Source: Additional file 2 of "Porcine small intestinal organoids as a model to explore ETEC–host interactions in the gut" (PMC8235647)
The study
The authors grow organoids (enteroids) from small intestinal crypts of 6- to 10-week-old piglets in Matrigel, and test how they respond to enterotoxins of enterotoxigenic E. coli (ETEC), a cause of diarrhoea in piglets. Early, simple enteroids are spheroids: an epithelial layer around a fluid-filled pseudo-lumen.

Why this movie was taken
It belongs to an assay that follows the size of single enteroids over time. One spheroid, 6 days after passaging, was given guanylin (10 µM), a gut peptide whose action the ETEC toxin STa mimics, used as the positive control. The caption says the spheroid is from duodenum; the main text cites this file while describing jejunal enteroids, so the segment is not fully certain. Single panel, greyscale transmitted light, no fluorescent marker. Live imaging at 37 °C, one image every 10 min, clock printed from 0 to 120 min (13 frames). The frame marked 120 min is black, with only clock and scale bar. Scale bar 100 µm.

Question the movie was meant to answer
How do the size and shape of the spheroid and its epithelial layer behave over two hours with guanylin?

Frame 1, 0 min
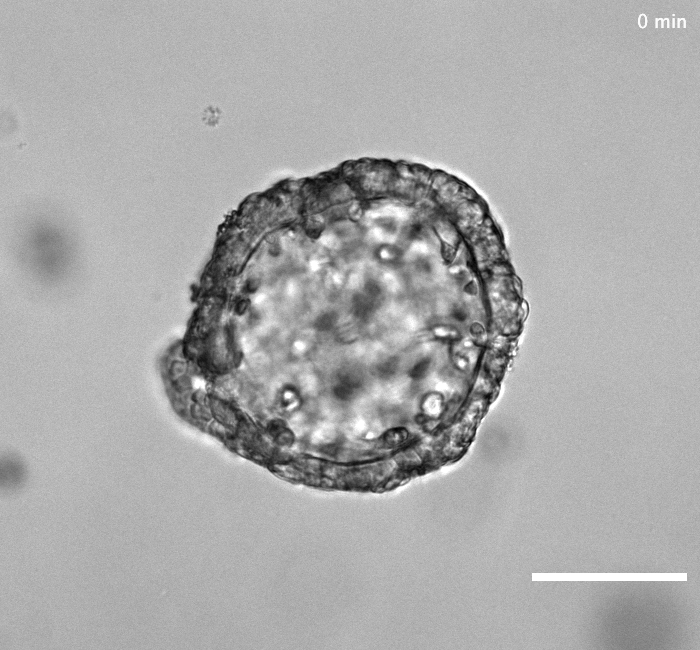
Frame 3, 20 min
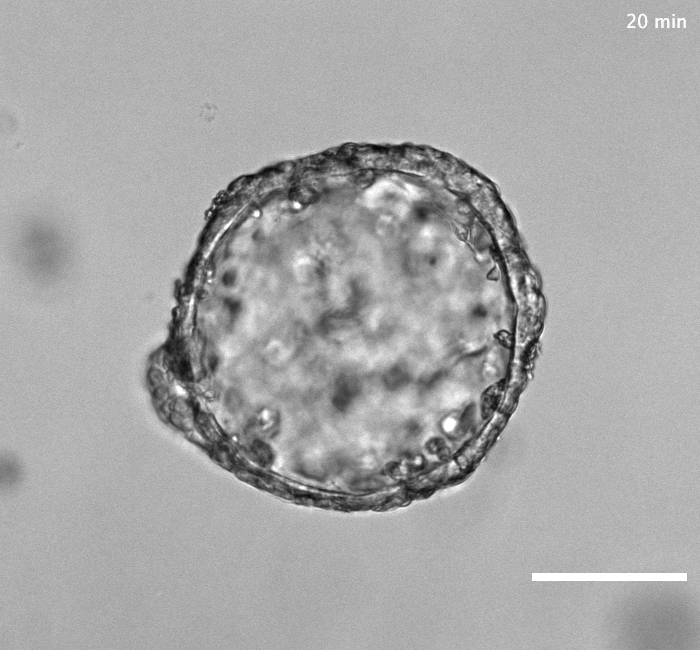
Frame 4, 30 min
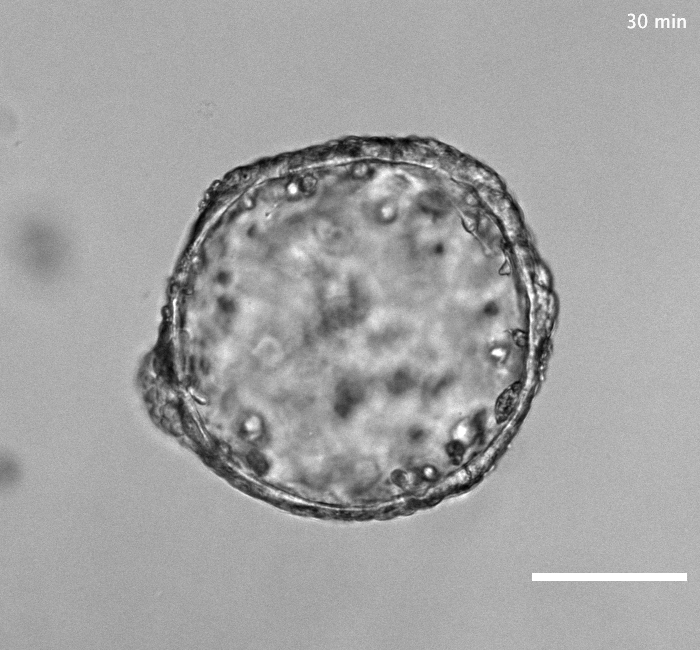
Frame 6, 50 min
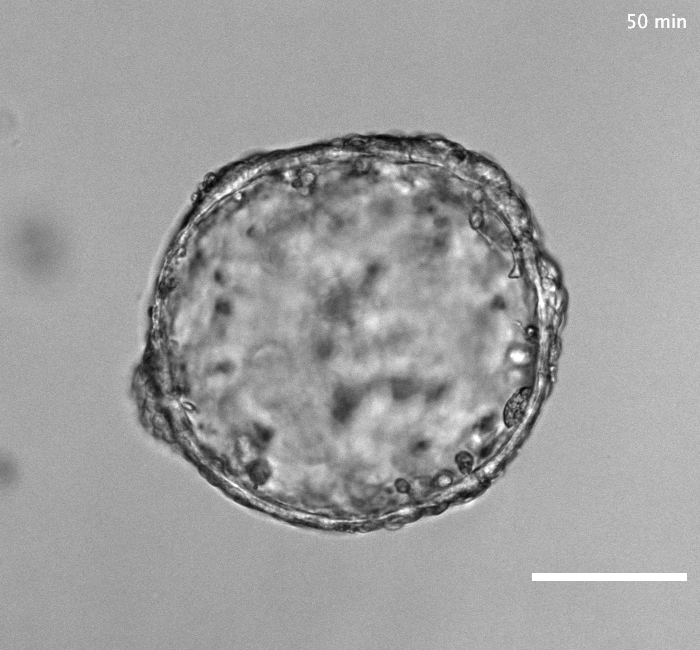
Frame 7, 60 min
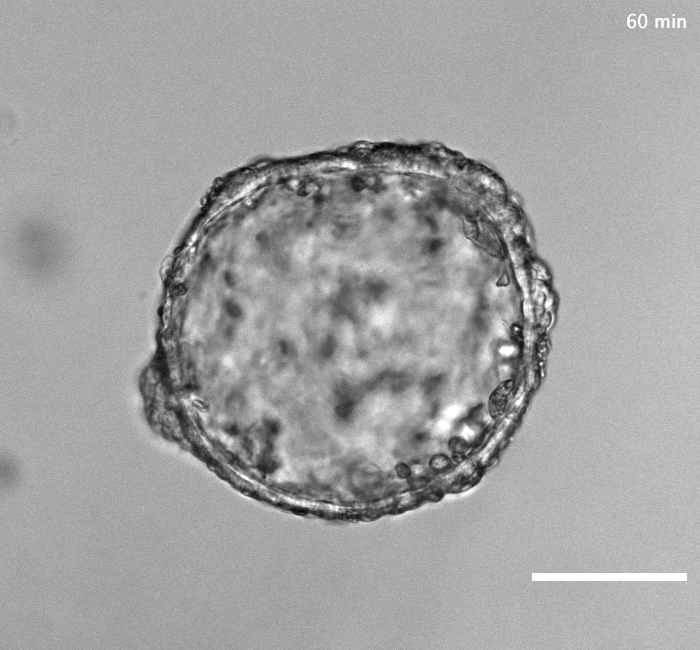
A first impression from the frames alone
One of the thickest parts of the wall becomes the thinnest, then regains its thickness. The frames weaken the notes' statement that the layer simply 'yields where it is thinnest'. At 0 min this flank is dark and tall, by eye roughly 30 µm, with a dark mass pushing into the lumen at the base of the lobe. By 20-30 min it is among the thinner parts, and by 50 min it is 8-9 µm. The opposite flank starts at a similar thickness and appears to thin only about half as much. By 80-90 min the thinned flank is tall and dark again, and a dark mass returns at the lobe base. One domain therefore takes an outsized share of a large, reversible strain, and it is the same flank where the bleb and plume appear. Other epithelial domes under pressure are known to let some cells extend greatly while neighbours do not. Locally softened cortex, or stored shape in folded or crowded cells, would give this pattern (inference). The main alternative is that the wall was cut obliquely at 0 min and looked thicker than it was.

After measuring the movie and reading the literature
One wall patch thins most, then recovers
In one fluid-filled pig gut organoid, a fairly thick patch of wall thinned more than the opposite wall as the organoid swelled and its outer length recovered on collapse, but one flat image series cannot say why, or that no other patch stretched as much.

First, the limits. This is one spheroid and one collapse, in one optical plane. Stacks, cell outlines, actin imaging and an unstimulated control are missing, so no cause can be tested.

An epithelial shell filled by its own secretion need not thin evenly. Here the outline grows until 50 min, collapses by 70-80 min and refills. Does the flank above the lobe go from thick to thinnest and back?

At 0 min the flank is 26-30 µm, at the 76th-88th percentile of the wall: thick, not thickest. At 50 and 60 min none of the 45-47 other wall blocks is thinner, on either of two line choices; at 20-30 min 3 to 11 are. The upper-right wall keeps roughly 0.6-0.9 of its thickness. Against this, the deeper dark line read by eye puts the lower flank at 13-16 µm, no thinner than the bottom wall. Strong relative thinning is seen; 'the thinnest' depends on the edge.

Outer landmarks give a test without the inner edge. From 0 to 50 min the flank arc lengthens 1.39-fold, the outline 1.21, the top/upper-right 1.16. With landmark error the flank range is 1.19-1.62; it exceeds the top/upper-right in 98.5% of draws but is the largest of five arcs in only 77%. Automatic matching gives 1.41-1.44, yet matches worst in the flank and finds up to 1.41 near the right edge. After collapse the arc returns to 0.94-1.02, in step with the outline. At constant volume, 1.39 predicts about 13 µm, so part of the apparent thinning to 6 µm is probably optical.

Oblique cutting at 0 min is the main rival: the flank's outer edge is the least sharp there, although its upper part shows a sharp apical line.

The plume lies within the flank, at a knob present from the start. No hole is seen, so a link between stretch and rupture is untested.

The ileal movie also becomes uneven, but its thick-to-thin sector is ambiguous and it never collapses. Initial thickness does not predict thinning in either movie.

The source reports global thinning, bursting and refilling, not regional strain. In Fig 2D the T0 and T110 panels appear swapped relative to this movie. Focused stretching with rupture is known in Hydra, and regional response to inflation in mouse organoids. What remains is a modest single example: about 70% likely that the flank stretched more than the top/upper-right, about 50% that it stretched most.

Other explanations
1. Oblique cut or overlap at 0 min, resolving as the shell rounds: about 25% as main cause, likely a contributor. FOR: blurred mass at the lobe base; at 0 min the flank has the weakest outer-edge gradient (about 20 against 25-37); double inner lines at 30-50 min. AGAINST: sharp apical line on the upper flank at 0 min; the outer arc needs no thickness reading (though tilt can also shift which outer points are in plane).
2. Inner-line choice or focus change: about 10% as the whole story. AGAINST: two line choices give the same rank at 50-60 min. FOR: the eye reading of the deeper line removes 'thinnest'.
3. Equal stretch of an uneven wall: about 10%. AGAINST: sector ratios 0.24-0.74 and changed ranks; FOR: wide landmark error.
4. Cell loss or rearrangement. AGAINST: recovery by 70-80 min. Cells cannot be counted, so open.
5. Pre-damaged site that ruptures. FOR: knob and plume share the place. AGAINST: no hole seen; the plume may be loosened debris.

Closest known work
Nearest: PMC11925399 (opened), Hydra spheroids: strongly uneven stretching focused at sites where 33 imaged rupture holes form, then resealing. Same: local excess stretch, swelling-collapse, recovery. Differs: driven by contraction of actomyosin fibres, cell-level 3D imaging.
PMC11999871 (opened), mouse intestinal organoids swollen with prostaglandin: crypt and villus regions respond differently to inflation. Differs: crypt opening, no burst cycle or thickness-rank change reported in the passages read.
PMC10690596 (opened), epithelial domes: cell stiffness and tension vary with stretch. It cites Latorre 2018 (PMC6520229, not readable), recalled as showing uneven, reversible cell stretch.
PMC8235647 (source, opened): global thinning, burst, re-swelling.
PMC8336346 (opened): correction, nothing relevant.
Left as new: a thickness rank change in one porcine enteroid wall.

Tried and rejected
Lobe notch as landmark: an overlap, not a wall point. Global masks include halo and plume; used for size trend only. Traced line as absolute thickness: it hops between bright and dark lines. My earlier landmark error of 0.06-0.08 counted only one frame's error and was too small; replaced by Monte Carlo. Automatic flank stretch of 1.51-1.55 for 180-216° not used as headline, since matching is poorest there. 'Thick regions thin most' tested and not supported. Spliced or repeated frames: none suggested. Recovery not judged from thickness alone; traced thickness was not run after collapse.

